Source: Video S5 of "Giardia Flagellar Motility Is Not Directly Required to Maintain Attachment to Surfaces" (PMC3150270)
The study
The authors alter flagellar beating in Giardia intestinalis trophozoites (strain WBC6) and test what part flagella play in attachment to surfaces. One tool is a morpholino that blocks translation of PF16, a protein of the central microtubule pair of the flagella.

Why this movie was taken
It compares attachment over time in three populations: wild type, cells given the anti-PF16 morpholino, and cells given a control morpholino with five mismatches (mispair). Equal numbers of live cells, chilled and then warmed, were placed in a microwell under mineral oil and filmed by epifluorescence with a 10x objective. The membrane dye CellMask Orange, shown in grey, makes all cells visible; it does not itself report attachment. The assay covers up to 30 min. The caption says glass, the main text a plastic 96-well plate. The two frames checked each show one unlabelled field with no clock or scale bar; they look like different fields, so the conditions probably play one after another, in an unconfirmed order.

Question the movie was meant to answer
How does the number of attached cells change over time in each population, and does it differ between them?

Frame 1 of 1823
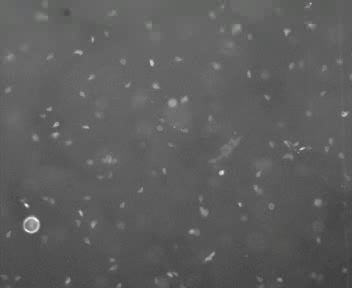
These are Giardia trophozoites, intestinal parasites that must hold onto a surface to avoid being swept away by gut flow. From other work, each cell has eight flagella in four pairs and a ventral disc, a rigid microtubule cup that grips the substrate. The flagella drive swimming and steering; whether their beating also generates the holding force, for instance by pumping fluid from beneath the disc, has long been debated. PF16 belongs to the central microtubule pair that helps coordinate the beat, so knocking it down tests whether cells with faulty flagella can still reach a surface, orient the disc against it and stay there. Chilling releases trophozoites, and warming restores motility and lets attachment begin again.

Here the population appears mostly unsettled. Scattered, mostly single cells lie at different depths, some compact and sharp near the focal plane, others blurred into faint discs above or below it, with a few gathered in small clumps. This fits a suspension still swimming or sinking. CellMask marks membranes whether or not a cell is attached, so even the sharp cells may only be passing through focus; attachment will have to be judged by cells staying put. Which population this is remains unknown.

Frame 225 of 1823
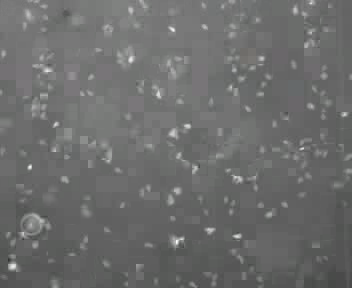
The title card identifies this population as wild type, so these cells have intact PF16 and normal flagella, and they are now settling onto the surface. Many more compact trophozoites lie near the focal plane than at the start, with fewer faint, out-of-focus cells, and the gain persists across later frames. Several newly arrived cells stay put while neighbours change position, the behaviour expected of attachment. A few cells have held their places since the first frame, so some were probably on the surface already. Arrival is not always lasting: one bright cell stayed nearby for much of the interval, then left.

Warming has probably restored the flagellar beat, letting cells swim down and orient the ventral disc against the surface. Sinking could also bring them there, and only the knockdown comparison can test the flagella's part. Blocky compression and shifting brightness make exact counts unreliable, and playback time may not equal assay time.

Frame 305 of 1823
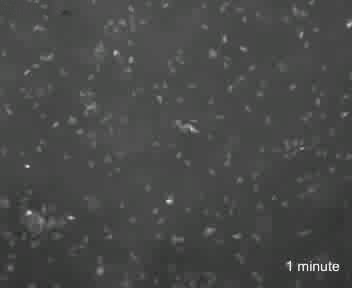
The wild-type population now holds a standing set of attached cells while other trophozoites are still exploring, and the movie's own label puts this at 1 minute into the assay. Many individuals, including several isolated cells and one close pair, keep the same positions throughout the interval. Between them, other cells appear, shift or vanish within a few frames, and the cells in the small central cluster rearrange without dispersing. Drifting or swimming cells would not hold their places like this, so the stationary ones are probably gripping with the ventral disc. Attachment by wild-type cells therefore begins within about a minute.

The number near the surface shows no clear further rise, suggesting that arrivals and departures are roughly balanced for now. The whole field dims, background included, so fainter cells should not be read as detaching. Whether the mobile cells are skimming along the surface or passing just above it cannot be resolved here.

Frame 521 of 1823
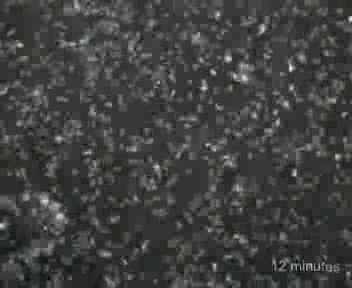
Wild-type trophozoites keep accumulating at the surface, and by the 12-minute label they form a dense population. From about 175 countable cells at 1 minute, the number near focus rises to about 240 at 3, 290 at 5, 415 at 7 and 500 by 10 minutes. Arrivals have therefore outpaced departures, so the balance I suggested at 1 minute was at most brief. The gain is fastest between 5 and 7 minutes and looks smaller between 10 and 12, when open gaps remain but many cells touch.

Cells with intact flagella are probably swimming down, meeting the surface and gripping it with their discs, while sinking adds to the supply. The haze between cells also darkens, as expected if suspended cells are being depleted, but the overall brightness shifts too much to prove it. Cells also gather around the rounded body near one edge, present since the start as a small ring and now wider; it could be a gas bubble.

Local patterns rearrange between time points, so some cells are probably still moving or exchanging places. Compression by 12 minutes prevents following individuals or deciding whether attachment is levelling off.

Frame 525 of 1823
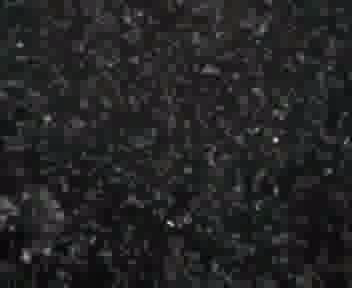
The wild-type population shows no attachment or detachment that can be trusted here. Far fewer cells stand out, but the background darkens along with them within four frames and the 12-minute label disappears, so a cut, fade or exposure change explains this better than cells releasing their discs together. The rounded body with cells gathered around it stays in the same place, which suggests this is still the same wild-type field, perhaps entering another time point, although compression could also carry over part of the old image.

Several bright cells now occupy different places. They may have moved or arrived during an unshown gap, but individuals cannot be linked across the change. A real loss of cells cannot be excluded until brightness recovers. This abrupt shift also weakens my earlier suggestion that darkening haze reflected depletion of suspended cells; the rise in attached cells through 7 minutes still stands.

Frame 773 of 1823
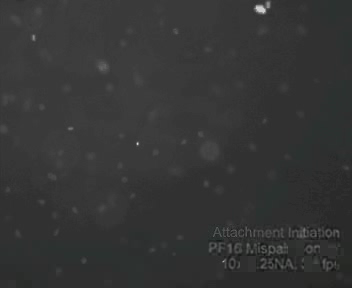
The wild-type population ends its 30-minute assay as a dense layer of trophozoites at the surface. Once the image clears after the 30-minute label, about 550 oval cells can be counted, some crowded together and others separated by bare gaps. The apparent loss I left open after 12 minutes was therefore not lasting detachment. This is only slightly more than the 500 or so seen by 10 minutes, so most of the filling came early and the layer has probably come close to levelling off. A few bright bodies hold their places from 20 to 30 minutes, consistent with a stable grip, though dead cells or debris could do the same.

The movie now restarts with the mispair control. Its five mismatches should leave PF16 translation intact, so this population tests whether morpholino treatment itself impairs attachment. Most cells are faint and out of focus, probably still suspended, and the field looks sparser than the wild-type start, with roughly 65 to 90 countable bodies against 105 to 120. Even the blurred cells keep identical positions behind the title, which suggests a held image, so their stillness says nothing about attachment yet.

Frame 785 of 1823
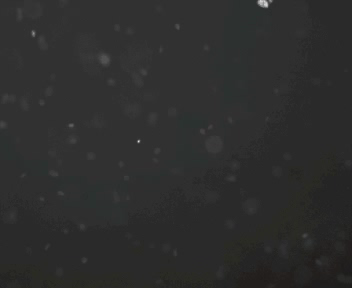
The mispair-control cells are now live in the movie, and most are still suspended. The population held exactly still until the title cleared, which confirms the held image I suspected, and then began to move.

Two kinds of motion can be separated. Many cells, sharp and blurred alike, drift a short way in the same direction, along with a large bright clump and a broad, out-of-focus body. Their steps differ in size, so moving fluid, perhaps convection as the well warms, is more likely than the whole stage shifting. Other cells appear, vanish or change place against this drift; those are probably swimming, which would mean their flagella work as expected for a control, though the beat itself is not visible.

A few cells barely move while their neighbours drift, and these could be early attachers, but the stretch is too short to tell. The number near focus shows no clear rise, and the image dims, so fainter cells should not be read as losses.

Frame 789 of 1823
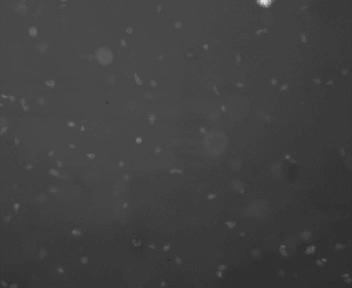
The mispair-control population has not gained cells at the surface in any way that can be trusted here; what changed most is the depth being viewed. Several bodies that were sharp or compact swell into soft discs while keeping nearly the same positions, as other blurred cells sharpen in place, including some with the tapered or crescent outlines expected of trophozoites tilted or seen side-on. Settling would not make cells sharpen and blur together like this, so a focus adjustment is the likelier cause, with a brighter image also revealing fainter cells.

This weakens my earlier reading that most of these cells are suspended: some blurred cells may already have been resting on a surface outside the focal plane, though staying in place this briefly does not prove disc grip. Other cells appear in new places or lose their earlier ones, so some are probably still swimming or drifting, though an unshown time gap is possible. Attachment should be judged from this new plane onward.

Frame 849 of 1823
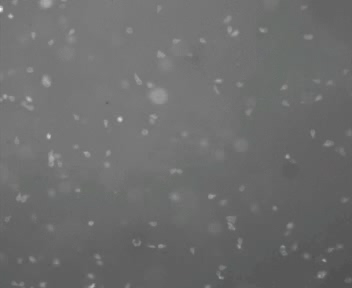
The mispair-control population now has a standing set of cells on the surface by its 1-minute label, much as wild type did. Moving fluid provides a natural test of grip: two large, out-of-focus bodies are carried a long way in the same direction, and a bright round cell follows them over a shorter distance. Meanwhile the tapered cell, a close pair and several isolated trophozoites hold their places throughout. This supports fluid drift rather than stage movement, and the stationary cells are probably anchored by the ventral disc, though inert material could also stick. The round cell's shorter drift may mean it lies nearer the surface, where flow is slower.

Some later arrivals also stay put, including a small group near one edge, while other cells still change place, so exploration continues alongside attachment. Morpholino treatment itself therefore does not prevent early attachment. The drifting bodies jump ahead near the label, suggesting an unshown time gap, and the late brightening reveals faint cells, so the apparent rise in number cannot be taken at face value.

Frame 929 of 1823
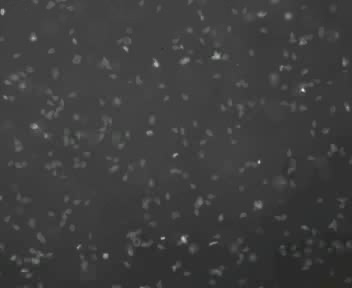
The mispair-control population is filling the surface steadily, so morpholino treatment itself does not block accumulation, but it is doing so more thinly than wild type. Countable cells rise from roughly 100 at 1 minute to about 140 at 2 and 180 at 5, where wild type had about 290. This field also began sparser, so the gap need not mean weaker attachment. I could not trust the apparent gain at 1 minute because the image had brightened. This later rise continues as the image darkens, so it is probably real.

The tapered cell, a ring-shaped cell and a close pair keep their places throughout, while the bright round cell is still carried slowly past its neighbours. The stationary cells therefore resist the moving fluid, as expected of disc grip, and several small groups formed by 2 minutes hold their places through 5 minutes.

Cells are probably still arriving by swimming, helped by sinking, and some blurred ones remain off the plane. The pattern changes abruptly late on, suggesting an unshown time jump.

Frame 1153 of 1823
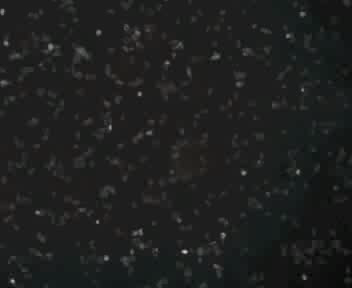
The mispair-control cells build and then keep a well-covered surface from the 7-minute label past the 20-minute label, so their early accumulation was not a brief visit. Countable cells rise from about 240 at 7 minutes to 280 at 10 and nearly 300 at 12, then show no clear further gain through 20, so arrivals and departures are probably closer to balance. Turnover continues, mostly among newcomers: about four in five places held at two successive labels are still held at the next, against roughly a third of newly occupied places. A slender, rod-like cell holds its place through 12 minutes and then loses its brightness, leaving a faint shape that may be the cell or only compression residue. Several compact bright cells appear between 10 and 15 minutes and then stay in place beyond 20. That persistence fits disc grip, although rounded or dead cells stuck to the surface would look the same.

Faint cells fade along with the background, so their dimming should not be read as detachment. Compression also freezes faint patches in place and may exaggerate retention. The layer remains sparser than wild type, about 280 cells at 10 minutes against nearly 500.

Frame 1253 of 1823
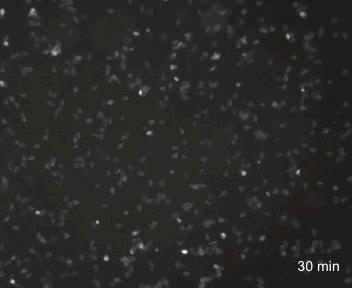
The mispair-control population ends its 30-minute assay with trophozoites spread across the surface, well covered but thinner than wild type. Once the final image resolves, about 310 small oval cells can be counted between bare gaps, against about 550 in the wild-type layer, so the earlier fading was not mass detachment. These cells sharpen in place under an unchanged 30-minute label as compression clears, so they are not a late burst of arrivals, and the total is close to that at 12 minutes.

Many bright cells keep their positions from 20 through 30 minutes, consistent with lasting disc grip, although dead or stuck cells could do the same. Turnover probably continues around them: one bright cell is gone by 25 minutes, another has appeared by then and stays, and a further one joins between 25 and 30 minutes.

Morpholino delivery with a mismatched sequence has not prevented accumulation or retention. The lower final number may reflect this field's sparser start, since both populations grew several-fold, but a mild effect of the treatment cannot be excluded. This control, rather than wild type, is therefore the fairer reference for the PF16 knockdown.

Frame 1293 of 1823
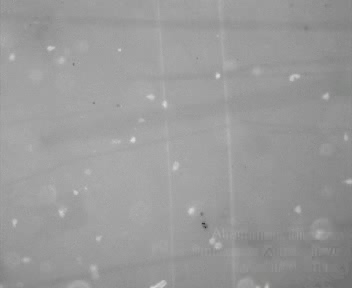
The third population now appears, and by elimination it is probably the anti-PF16 knockdown, though no readable title confirms this yet. Like the other two populations it begins sparse: a few dozen compact cells and close pairs lie near the focal plane, with others blurred into discs off it. One image cannot show whether any of them are attached or swimming.

From other work, algae lacking PF16 have an unstable central pair and paralysed flagella. A morpholino blocks only new PF16 synthesis, so protein made earlier may persist and the defect may be partial. If beating mainly brings cells to the surface, they should accumulate slowly but hold once settled; if it also generates grip, arrivals should fail to stay. Fine lines, probably scratches on the well, may serve as fixed landmarks. The brighter background makes brightness comparisons between populations unsafe.

Before the cut, the mispair-control cells stayed identical in what looks like a held image, so this adds no evidence of grip.

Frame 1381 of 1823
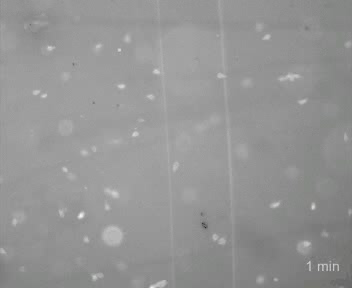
The title now confirms that these are PF16-knockdown cells, and some of them are holding the surface by the 1-minute label. Their image was frozen behind the title, so only the stretch after it cleared is informative. Over that stretch, several isolated trophozoites and a rod-like body keep their places relative to the scratches, while other cells leave and new compact ones appear. The scratches stay put and about equally clear, so stage movement or refocusing is an unlikely cause. The number near the surface rises modestly.

The stationary cells may be gripping with their discs, although dead or stuck cells would look the same. One close pair shifts by about a cell's width, perhaps loosely held, and a small cluster lengthens as neighbours join or pass over it. Many cells remain blurred off the plane.

Knockdown has therefore not abolished movement or arrivals, but swimming, sinking and fluid drift cannot be separated here. Residual PF16 could also support some beating. Whether accumulation lags will show only at later time points.

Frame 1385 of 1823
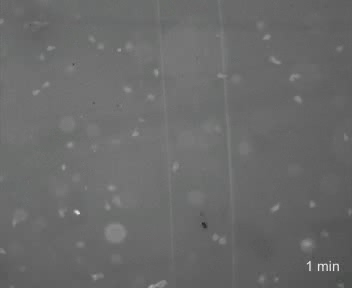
Around the 1-minute label, some PF16-knockdown cells hold their places while others pivot or move away, so contact with the surface does not yet mean firm grip. Against the fixed scratches, several isolated trophozoites and a close pair stay put, while large out-of-focus bodies shift a short way in roughly the same direction. This looks like the fluid drift seen in the control, which the stationary cells resist.

A few cells, including one beside a scratch, change orientation with little displacement. They may be loosely tethered or turned by residual flagellar beating or flow; two snapshots cannot distinguish these, or rule out one cell replacing another. One member of a second pair relocates while its partner stays, and the cluster that had lengthened is compact again, so its extension was probably a passing neighbour rather than a lasting addition.

The changes and dimming arrive abruptly, suggesting an unshown time gap, so speeds cannot be inferred. The number near the surface shows no clear rise or fall.

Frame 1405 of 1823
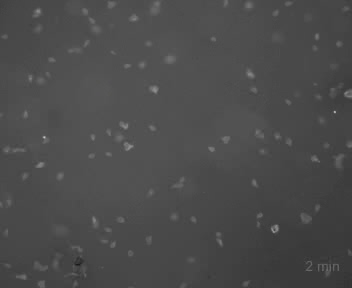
At least one PF16-knockdown cell is turning on the spot, so faulty flagella have probably not left these cells entirely motionless. The brightest trophozoite passes through a series of orientations without leaving its place. Earlier I could not exclude one cell replacing another, but this sequence favours a single, loosely tethered cell. An out-of-focus body nearby drifts steadily in one direction; such flow would tend to align a tethered cell rather than keep turning it, so residual beating is likely, though shear could contribute. The close pair and several isolated cells hold still against the same drift, consistent with disc grip.

At the 2-minute label many more compact cells are in focus, mostly single, with fewer blurred discs. The scratches and dark speck have vanished, however, so this appears to be a different field, and local density or focus could explain the gain. Knockdown cells are therefore abundant near this surface at 2 minutes, but neither their rate of accumulation nor their grip can be judged across this cut.

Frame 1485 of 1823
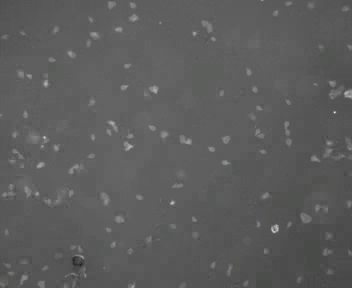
The PF16-knockdown cells are still gathering at the surface between the 2- and 3-minute labels, and some newcomers hold on. The dark rounded body and a bright speck stay fixed, so unlike at the last cut this is one field and individuals can be followed. Many isolated trophozoites and a three-lobed cluster keep their places throughout. One cell that settles above that cluster soon after the start is still there at the end, so knockdown does not make every arrival fail to grip, although residual PF16 could be helping.

Other cells are restless: several leave early, and a branched group near one edge forms, breaks up and is replaced by a denser, constantly rearranging crowd. These cells are probably swimming or loosely held, though flow could also shuffle them.

Much of the gain appears abruptly as the image brightens toward 3 minutes, probably across an unshown gap, so its rate is uncertain. The surface still has wide gaps, but a deficit relative to the controls would need counts.

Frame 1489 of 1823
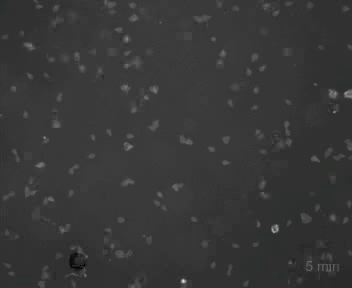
Many PF16-knockdown cells have kept their hold between the 3- and 5-minute labels, the best evidence so far that these cells can stay attached. The dark rounded body remains, so this is the same field after a time jump. Across it, the three-lobed cluster, the cell that settled above it, a close pair and many isolated trophozoites keep their positions, often with the same outline and orientation, so replacement by other cells is unlikely. More than half the occupied places are still occupied, far above the few per cent expected by chance. This fits disc grip that does not need a fully normal beat, although residual PF16 may help and dead cells could also stick.

Exchange continues alongside. Several cells and small groups are gone, while new singles, pairs and a trio occupy former gaps. Some departures may be cells that never gripped firmly, but their paths fall in the unshown interval.

Gains appear to exceed losses modestly, by perhaps a fifth, so the surface is still filling. The mispair control gained by nearly a third between 2 and 5 minutes. Dimming and block artefacts make faint cells unreliable, so slower accumulation than in the controls remains unproven.

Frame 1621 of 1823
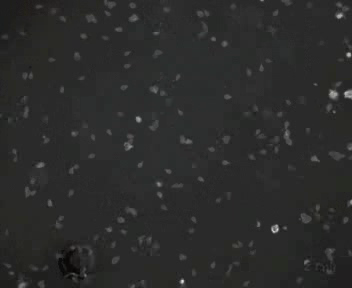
The PF16-knockdown population is now turning over more than growing: between the 5- and 12-minute labels countable cells go only from about 136 to 145, because gains and losses look nearly matched. Many settled cells stay in place, including a close pair, a tapered cell and numerous isolated trophozoites. Nearly nine in ten places held at two successive labels are still held at the next, much as in the mispair control, which strengthens the case for lasting disc grip without a fully normal beat. Residual PF16 or adhesion of dead cells could contribute.

Other cells remain unsettled. A bright, blurred cell creeps along at 10 minutes; by 12 a sharper cell lies about two cell lengths farther in roughly the same direction and stays still. This is probably one drifting cell that has landed and gripped, although the link crosses an unshown gap. Another trophozoite loses the neighbour beside it between 7 and 10 minutes and turns upright almost in place, so it can probably still pivot.

The mispair control rose by nearly two thirds over the same span, so this weak net gain suggests slower arrival, or loss of poorly held newcomers. The dark rounded body roughly doubles in width, with cells around its rim. It is probably a gas bubble expanding in the well, and may displace nearby cells.

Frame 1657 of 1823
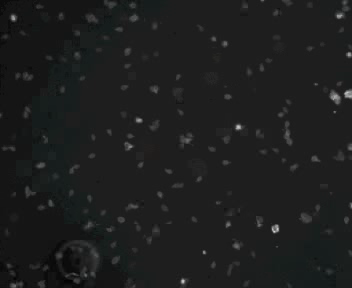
Retention is outlasting recruitment in the PF16-knockdown population: through the 15-minute label many cells hold on, but the surface gains few overall. The chain of cells, the tapered cell and many isolated trophozoites keep their places even as a blurred round body and a bright cell near one edge creep in the same direction. Both appear farther along after the time jump, although that match is uncertain. Such shared movement suggests flow rather than swimming, and the settled cells resist it, as disc grip would predict.

Exchange continues. One loose group thins and another disappears, probably through loss of weakly held cells, while a close pair gains neighbours and a blurred cell sharpens in place and remains, perhaps settling. New bright cells appear after the jump, too late to judge their grip.

This weak growth still favours impaired arrival or uneven retention over total loss of grip, but the darker background may hide faint cells. The probable bubble enlarges slightly.

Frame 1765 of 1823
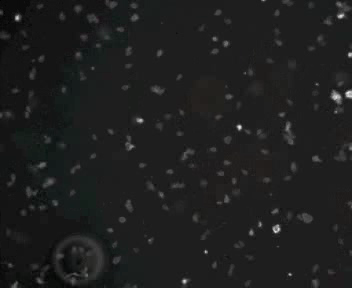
The PF16-knockdown population finishes its 30-minute assay still holding on, with newcomers balanced by losses. From 15 to 30 minutes, the chain, the tapered cell, the bright ring-shaped cell and many isolated trophozoites keep their places, as lasting disc grip would predict, although residual PF16 or dead, stuck cells could contribute. Countable cells stay near 140 to 150 throughout, so the weak net growth I described at 15 minutes continues.

Arrivals have not stopped. A formerly bare area near the chain gains scattered singles by 25 minutes and more by 30, and at least one of the 25-minute arrivals stays. Most newcomers are brief visitors, however: only about one in five newly occupied places is still occupied at the next label, against more than four in five places already held. The small cells beside the ring-shaped cell separate and are rearranged or replaced, and the three-lobed cluster loses its earlier form.

The surface keeps wide gaps, with about half the cells of the mispair control at 30 minutes. That fits slower delivery by poorly coordinated flagella, or failure of newcomers to secure a first hold, rather than loss of grip by settled cells. Different starting densities, dimming, the enlarging probable bubble and the single field limit the comparison.

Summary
Giardia trophozoites must reach a surface, orient the ventral disc against it and hold on. From other work, flagella drive the swimming, PF16 stabilises the central pair that coordinates their beat (PMC2944832), and attachment proceeds in stages, from skimming contact to a close seal (PMC8986099). In all three populations, warmed cells began sparse, with many blurred off the plane. Wild-type cells rose from about 105 to 175 at 1 min, 415 at 7 and 495 at 10, ending near 550. Mispair-control cells, which started sparser, went from about 140 at 2 min to 240 at 7 and nearly 300 at 12, then stayed close to that, ending near 310. Stationary cells resisted fluid that carried other bodies past them. PF16-knockdown cells numbered about 100 at 2 min and 135 at 5, then hardly grew, staying near 140 to 150 through 30 min although newcomers kept appearing. Settled cells kept their places about as well as control cells, so knockdown probably limited delivery, or the first hold, more than established grip.

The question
The movie answers this partly. Cells at the surface increase in every population, but to different levels. Wild type (frames 305, 521, 709) rises fastest and ends densest. The mispair control (849, 929, 1153, 1253) follows a similar course at just over half the density. PF16 knockdown (1405 to 1765) begins not far below the mispair control at 2 min but reaches only about half its number at 30 min, with most of its gain over by 5 min. This suggests fewer attached knockdown cells, not failed attachment. The difference is uncertain: each condition is one field, the knockdown field changes by 2 min, starting densities and focus vary, touching cells merge in counts, compression hides faint cells, and CellMask does not report attachment. Replicate fields are needed.

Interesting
1. Individual PF16-knockdown cells, including the ring-shaped cell, hold position from 2 to 30 min (frames 1405, 1765). Grip may not need a normal beat once established; in a companion TIRF movie a knockdown cell labelled as having a discontinuous flagellar waveform also shows a closed seal at its disc margin. Confidence is moderate, since residual PF16 or dead, stuck cells could explain persistence. Viability dye, single-cell PF16 measurement and calibrated flow would test this.

2. One knockdown cell turned on the spot at the 1-minute label (frames 1385 to 1401), staying within a fraction of its length while an out-of-focus body drifted at least three cell lengths past. It may be loosely tethered while residual beating turns it, an intermediate between contact and full disc seal. Confidence is low to moderate, since shear could contribute. High-speed imaging of flagella, with TIRF of the disc margin, would separate these.

3. Turnover falls mostly on newcomers. In mispair-control and knockdown cells alike, places held at two successive labels usually stay held at the next (more than three in four), whereas only about a fifth to a third of newly occupied places do, slightly fewer in the knockdown. Knockdown cells also occupy roughly half as many new places per interval. This suggests an early, weak contact that either fails or matures into lasting grip, with fewer knockdown cells reaching it. Confidence is moderate for the two classes and low for the difference between populations, because passing cells count as newcomers and compression can freeze patches. Continuous tracking of single cells from first contact, in replicate fields with matched starting density, would test this.

